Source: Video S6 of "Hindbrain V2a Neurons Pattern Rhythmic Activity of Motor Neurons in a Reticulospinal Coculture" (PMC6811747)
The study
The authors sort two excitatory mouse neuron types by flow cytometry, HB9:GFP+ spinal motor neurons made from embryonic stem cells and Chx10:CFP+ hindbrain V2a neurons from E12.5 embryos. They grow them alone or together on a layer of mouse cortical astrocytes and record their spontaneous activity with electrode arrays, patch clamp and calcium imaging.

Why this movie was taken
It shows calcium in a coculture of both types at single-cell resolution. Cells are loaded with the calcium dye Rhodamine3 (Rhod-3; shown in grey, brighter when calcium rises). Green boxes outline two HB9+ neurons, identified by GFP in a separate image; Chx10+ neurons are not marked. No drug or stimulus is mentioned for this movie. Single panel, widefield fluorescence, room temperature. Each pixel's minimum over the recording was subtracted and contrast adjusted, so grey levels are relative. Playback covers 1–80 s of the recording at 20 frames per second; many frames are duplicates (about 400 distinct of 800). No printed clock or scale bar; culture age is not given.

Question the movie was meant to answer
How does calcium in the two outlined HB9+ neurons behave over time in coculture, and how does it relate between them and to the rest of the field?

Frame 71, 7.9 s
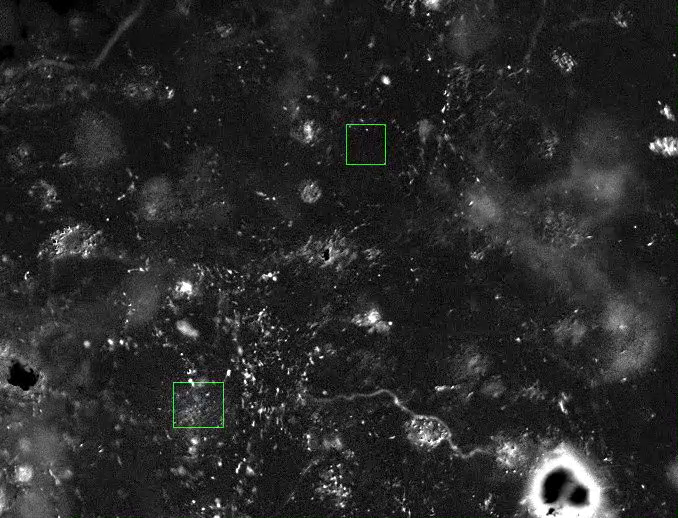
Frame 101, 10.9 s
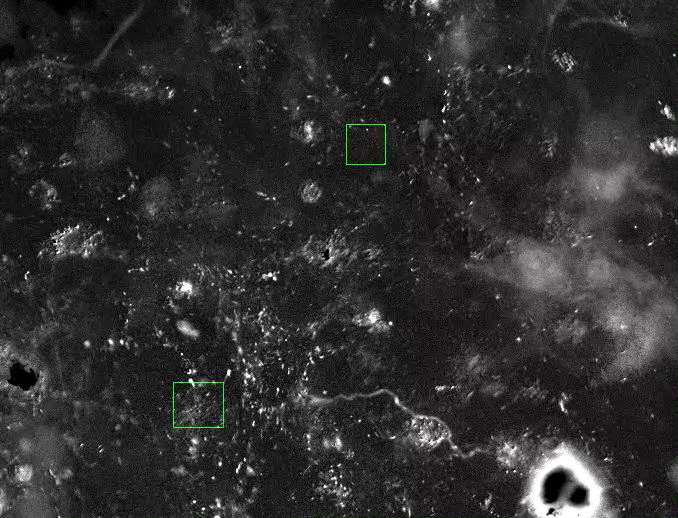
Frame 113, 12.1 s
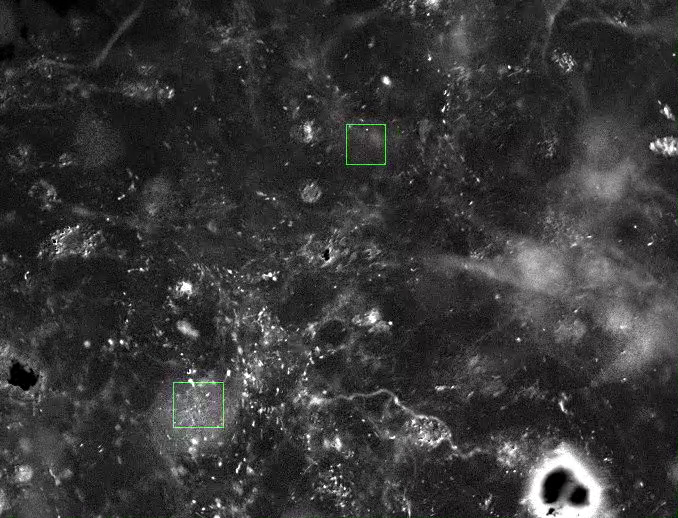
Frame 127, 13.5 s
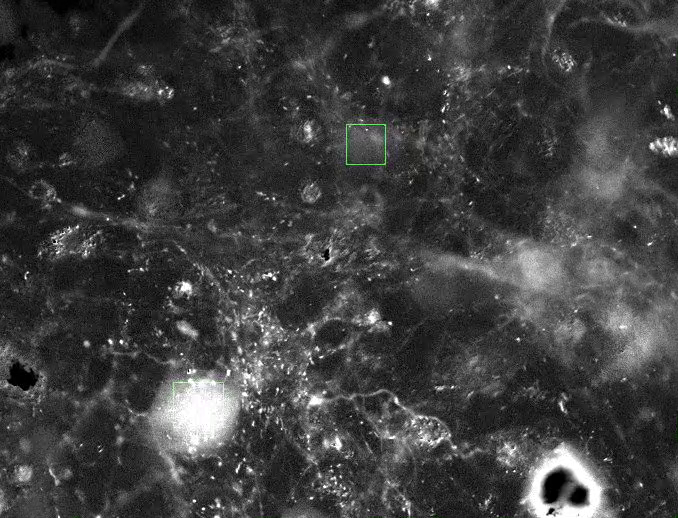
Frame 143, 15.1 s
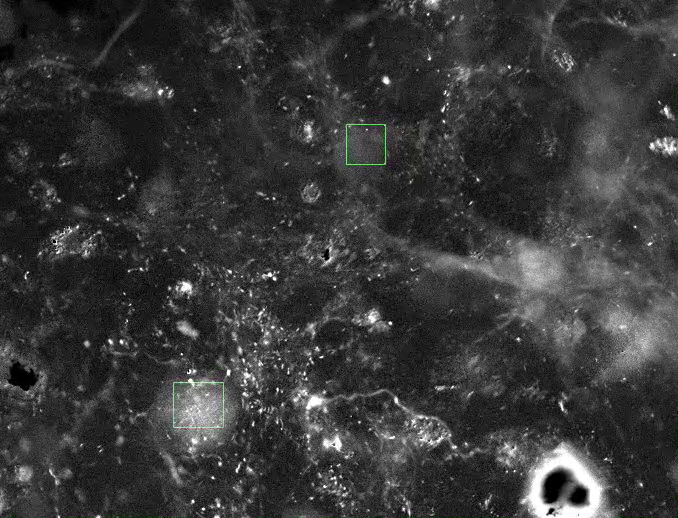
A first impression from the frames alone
A slow calcium wave travels along one process and ends in a lasting bright ring around a dark cell body. Frames: the process lights over several seconds, advancing away from the intensely bright body. A spot at its far end is bright by about 12 s, an outline around a dark rounded gap forms by about 14.5-17 s, and a second patch lights just beyond. The process fades by about 30 s, but the ring and patch stay bright to the end of the movie. Knowledge: this is far too slow for an action potential and much longer than a usual store-release transient. Inference: one possibility is a regenerative wave in a process wrapping another cell, followed by sustained calcium at the contact. Another is calcium overload running down a degenerating neurite into its terminal. The notes describe the wave but not the wave-to-contact handover or the persistence.

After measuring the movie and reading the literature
Slow glia-like calcium wave outlines a dark body
In one dish of neurons on astrocytes, a rise in calcium crept along one thin process for about five seconds, and a bright rim then formed around a dark round body at its end; the process did not join the neurons' bursts, so this is most likely an ordinary astrocyte calcium wave, though no marker proves the cell type.

What cannot be tested comes first. This movie carries no marker for the process, no raw data and no drug, so the cell type, the link between process and ring, and the mechanism are inferred. The event was seen once (one process, one ring, one movie).

It is real. A thin winding process lights progressively leftward from the side of the very bright body: half-rise moves from 3.2 to 7.7 s over 195 px (Spearman 0.92), although its middle part lights almost together. The end spot follows at 11.3 s, and a bright rim fills around a rounded dark gap from 11.7 to 16.4 s. A flat area then brightens at 15 s, the next at 22 s and a cell at the lower edge at 23 s. Drift is gradual and about 1.2 px in all, too little to make this.

Two parts of the first description shrink. Spots in the second patch were rising by 5.8 s, before the ring, so it is not simply a handover. The ring decays from 172 to 87 grey by 57 s, against 36-40 at the start, and is partly re-lit when a neighbouring slow event begins.

Which cell is it? The best available test is the network burst. Using one metric, 88 of 90 elongated neurite pieces chosen on the first burst also brightened in both later ones. In the process, one of 18 segment-by-burst values was above +1, and that by a hair. Its contrast actually fell in bursts 2 and 3, probably because its surroundings brightened; and at burst 1 it was already lit. So it is not a burst-active neurite. A silent or injured one would look the same and is not excluded.

The spread over flat cell-like areas and the abundance of equally slow rises in S6 and S5 favour glia. In S5 slow fills partly rim one HB9+ soma that stays dark, but no process leads to it. None of the five other movies shows the whole event.

I therefore put an astrocyte wave at about 68% and calcium overload in an injured neurite at 18%. The latter is weakened by recovery of unbeaded parts of the process by 36-40 s.

The paper says its astrocytes show slow calcium waves, but for this movie Fig. 4F plots only two HB9+ somata. The nearest study I opened, PMC5640625, describes slow astrocyte waves with rises lasting over two minutes, after mechanical stimulation and without neurons. What is left is a clear single example of a known kind of event. Speed cannot be compared, because the pixel size is unknown.

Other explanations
(a) Calcium overload spreading along a degenerating or injured neurite, about 18%. For: first lit near the very bright body with black holes; beaded; silence in bursts is also expected of an injured neurite. Against: unbeaded parts recover by 36-40 s, the bright body dims (104 to 28), the signal goes on into flat cell-like areas. Not excluded.
(b) Another cell type (OPC, microglia) or nanotube-like bridge, about 9%. For: single thin link. Against: nothing specific; no marker.
(c) Slow store-release wave in a healthy but quiet neurite, about 4%. For: shape. Against: no rise at bursts 2 and 3 after recovery, spread beyond it.
(d) Drift, focus or subtraction artefact making the wave, under 1%; drift does contribute to late ring texture.
Separate question: process wave and ring/patch as two partly independent events, perhaps 25%. For: patch spots start at 5.8 s. Against: end spot, then ring top, then ring right follow the front in order. Compatible with the glial reading.

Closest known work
NEAREST, opened by passages: PMC5640625 (rat cortical astrocyte cultures). Same: slow intercellular calcium waves (22.6 um/s proximal, 9.3 um/s distal) with rises in proximal cells that stay up beyond 120 s. Differs: mechanical trigger, no neurons, no single-process route, no rim. Left as new: only this n = 1 view of one thin process followed by a rim around a dark body.
PMC6811747 (source, opened by passages): same cultures, slow astrocyte waves reported generally; not this event.
PMC3342170 (opened by passages): NT2 neuron/astrocyte cultures; evoked astrocyte wave 5.6 um/s; also activity spreading along neuronal processes, which keeps the neurite rivals open. Differs: human line, no rim.
PMC9856934 (opened by passages): cites 15-27 um/s for astrocyte waves; astrocytes without neurons.
Seen as abstracts only: PMC11089000 and PMC10278990 (astrocyte signals from distal processes to soma in vivo); PMC3264548 (calcium waves after axotomy in fly, a lead for the injury rival).

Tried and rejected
Rejected: the process lighting at once; drift or a frame jump making the wave; the process being a burst-active neurite (same metric for process and neurites, cross-selected bursts, 400 shifted paths). Narrowed: 'ignores bursts' became 'does not rise in bursts', because its contrast drops at bursts 2 and 3; 'lasting bright ring' became 'slowly decaying and partly re-lit'; 'handover to patch' is weakened by the early patch spots.
Weak tests: the rim detector marks many dark gaps during any slow brightening, so counts of rings elsewhere are not used; for the 59-61.5 s event it gives 6 weak hits, best 24. The fixed threshold could not judge S1 or S8.
Scale: unresolved. My earlier guess of 0.3-0.5 um/px came from soma size. Fig. 5 panels carry 10 um bars that would suggest a smaller pixel if the magnification were the same, so no speed in um/s is used as evidence.

